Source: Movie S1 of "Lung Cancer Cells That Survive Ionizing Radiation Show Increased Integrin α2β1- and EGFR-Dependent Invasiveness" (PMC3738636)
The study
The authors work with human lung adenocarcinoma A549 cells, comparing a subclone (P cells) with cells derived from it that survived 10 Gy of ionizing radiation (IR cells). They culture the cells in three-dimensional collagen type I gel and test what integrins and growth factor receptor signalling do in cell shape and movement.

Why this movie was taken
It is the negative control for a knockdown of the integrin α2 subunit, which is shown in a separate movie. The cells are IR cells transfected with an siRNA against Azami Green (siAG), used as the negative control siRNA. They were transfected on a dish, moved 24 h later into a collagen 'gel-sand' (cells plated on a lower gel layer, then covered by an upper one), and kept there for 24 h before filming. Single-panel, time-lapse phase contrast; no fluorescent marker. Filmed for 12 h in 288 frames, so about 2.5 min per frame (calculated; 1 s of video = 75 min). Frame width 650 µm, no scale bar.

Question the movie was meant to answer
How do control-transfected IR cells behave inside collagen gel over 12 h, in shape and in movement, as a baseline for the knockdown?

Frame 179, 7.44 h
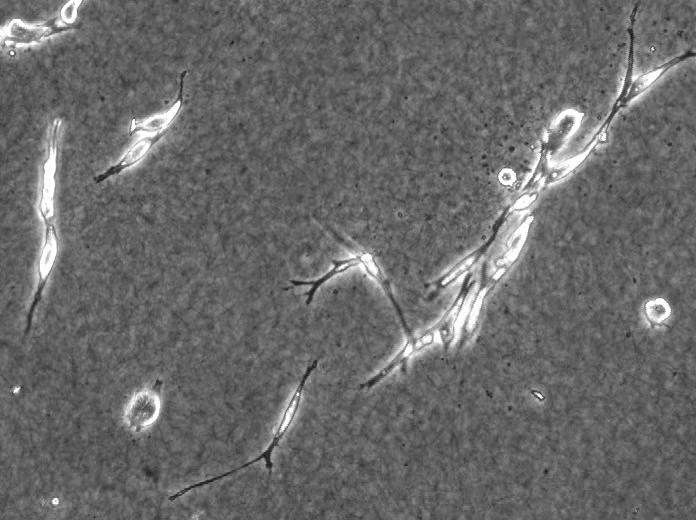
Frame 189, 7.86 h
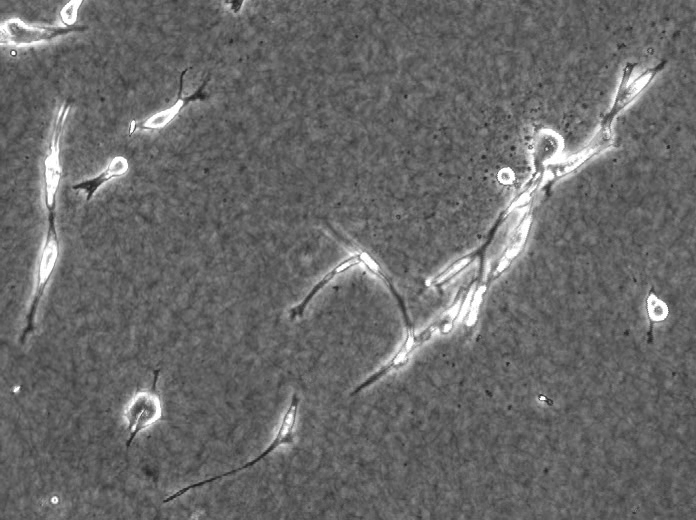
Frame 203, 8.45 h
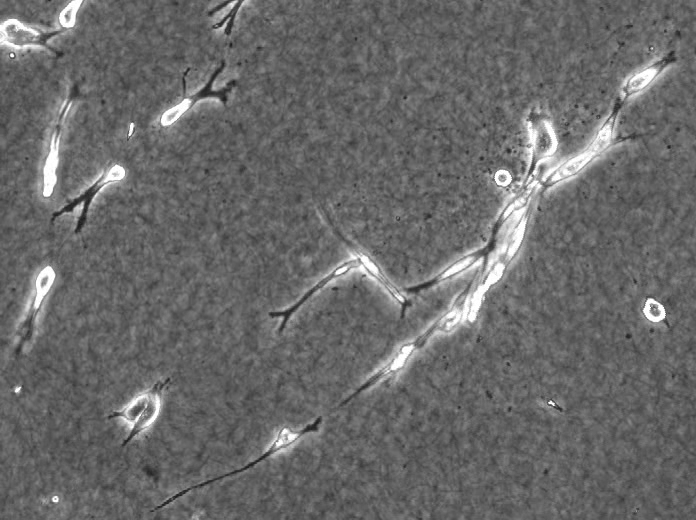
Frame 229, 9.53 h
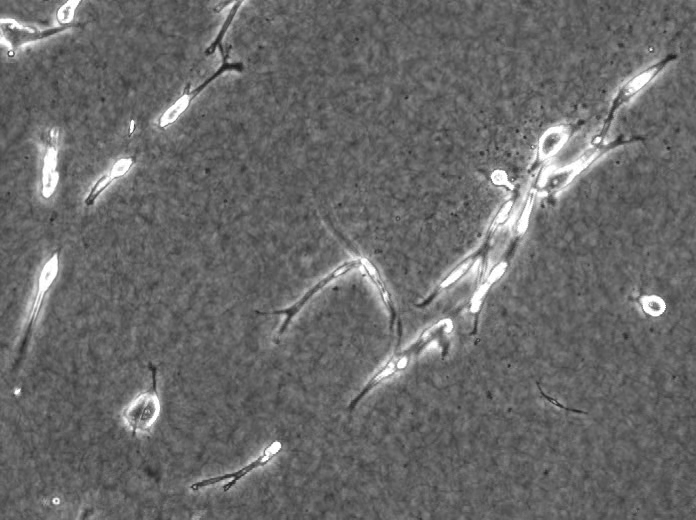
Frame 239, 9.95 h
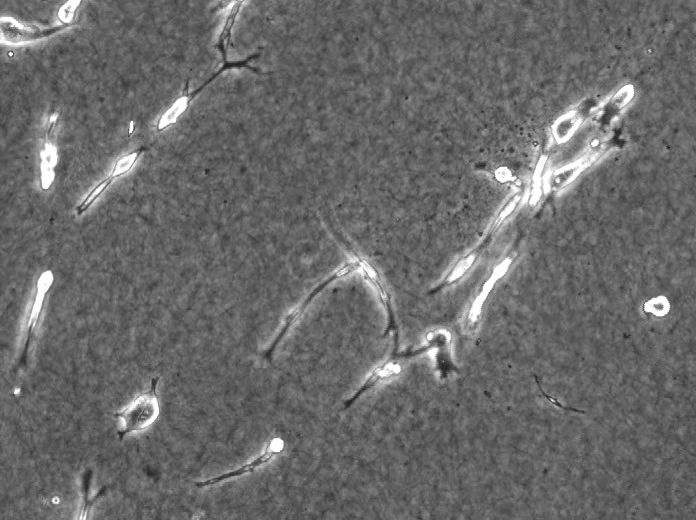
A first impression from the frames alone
A fragment left by a torn arm appears to lengthen two processes, then collapses. Seen: the arm is lost between about 6.82 and 6.94 h and leaves a small refractile body. By 8.9-9.5 h it carries thin processes at opposite ends, spanning about 50 µm. One process is then withdrawn while the other extends, and by about 10.8 h only a small particle remains. Established: enucleated cells and cytoplasmic fragments can polarise and migrate elsewhere. Inference: this may be an anucleate piece that kept a working actin-adhesion system for roughly 2-4 h in 3D collagen. If so, tip adhesions outlasted the arm and process dynamics can run locally, without the cell body. Identity is not proved in phase contrast.

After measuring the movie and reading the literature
A torn-off cell arm crawls for hours
In one event, a long arm of a lung cancer cell in a collagen gel snapped, and the small piece left behind shortened, moved about 25 µm, grew two opposite processes to span about 70 µm, and shrank to an inert bead about 3.8 h after the tear.

What cannot be tested comes first: there is no label and no z-stack, this is one event, and of the two thin arms I followed through a break only this one left an active piece. The other, in Movie S3, left inert dots.

A cell in the central cluster had held a long thin arm for hours. It thinned at one place and by 6.94 h had snapped; the far part recoiled toward its anchored tip, forming a bright bulb at the cut end. Frames come in near-identical pairs, so the true interval is about 5 min, as in the Methods.

What followed is not how debris behaves. The piece shortened to 23-31 µm, left its old site and moved about 20 µm between 7.44 and 8.57 h, and about 26 µm by 8.95 h, before drifting back about 12 µm. The forward part, roughly 0.3 µm/min, is similar to whole IR cells in Fig 1A. A process grew ahead, another behind, spanning about 70 µm near 9.6-10.1 h. From 10.0 h the rear process was withdrawn while the front advanced. At 10.45 h the rear broke free, the body jumped about 20 µm, probably by recoil, and it rounded into a still 4-5 µm bead. Field shift was at most 1 px and a nearby particle stayed put. Automatic traces gave shorter spans in several frames, which the pictures explain as breaks in a thin line.

Seen: tear, movement, growth, reversal, collapse. Inferred: no main nucleus, and working actin, adhesion and contraction. No bulge passed down the arm and the body is mostly 3-5 µm wide, about 1-3% of a round cell, but frame 189 measured 10.6 x 9.1 µm, probably halo. I hold the nucleus-free reading at about 82%. A micronucleus cannot be excluded. Adhesion lasting after the tear is supported only for minutes.

Two larger S3 bodies detached and grew processes but may be cells. The α2 knockdown movie has too few long arms to test α2.

The paper's text does not mention it, nor do Figs 1 and 3; the other figures were read as legends. Ruptured dendritic cells already form motile cytoplasts. A second-hand statement that 3D migration needs the nucleus makes the event mildly interesting, though the layered gel may be closer to a 2D slit. It is a new case of a known kind.

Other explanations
1) Passive recoil, debris or retraction fibres (about 5%). For: fits the first minutes, the jump at 10.45 h, and the inert dots in S3. Against: growth at both ends hours later, and reversal, while the nearby particle stays still.
2) Whole small cell, or one moving through focus (about 5%). For: no z-stack; frame 189 width. Against: traced from the arm; usually too thin; background stays in focus.
3) Piece carrying a micronucleus or some DNA (about 6%). For: cells descend from irradiated ones. Against: nothing; untestable here.
4) Collagen fibre pulled by the cluster (about 2%). Against: it carries a bright body and vanishes on rounding.
Also open: the left process may follow a track left by the arm; the right one went about 25-30 µm (by eye) beyond the furthest earlier tip I saw. The join between two gel layers may act as a quasi-2D path.

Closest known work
Nearest opened: PMC7265309 (Kopf 2020). Dendritic cells without microtubules or Lfc rupture into 'motile pieces' or 'migratory cytoplasts' in branched channels, and fragment in collagen gel. Same: tearing into motile pieces. Differs: leukocytes, drug or gene loss, chemokine gradient. Left as new: one such event in a carcinoma cell with control siRNA, from a thin arm, in layered collagen, with two opposite processes and an end point.
PMC4552846 (opened): cut Dictyostelium and leukocyte anucleate fragments mostly bleb; no gel.
PMC7500557 (opened): reports, citing Graham 2018 (not opened), that cytoplasts polarise and migrate in 1D and 2D but need the nucleus for 3D migration; a possible tension.
PMC13419584 (abstract only): motile neutrophil cytoplasts in lung.
Memory leads only, not verified: Albrecht-Buehler 1980, motile fibroblast fragments; Headley 2016 (PMC4892380 not in the collection), tumour-cell cytoplasts in lung.

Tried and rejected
First crop sat too low and was redone. Arm length before the tear merged with the cluster and is not used. The fixed-path line profile broke at thin parts; used only for its false-run test and picture. Gel drift, spliced frames and passive debris tested and rejected; focus only judged from background. Counting the two large S3 bodies as repeats was rejected. A check failed on frame numbering, redone in a check. My first report gave 30-35 µm of creep and 'a few per cent at most' of cell volume; both were too strong and are corrected here.

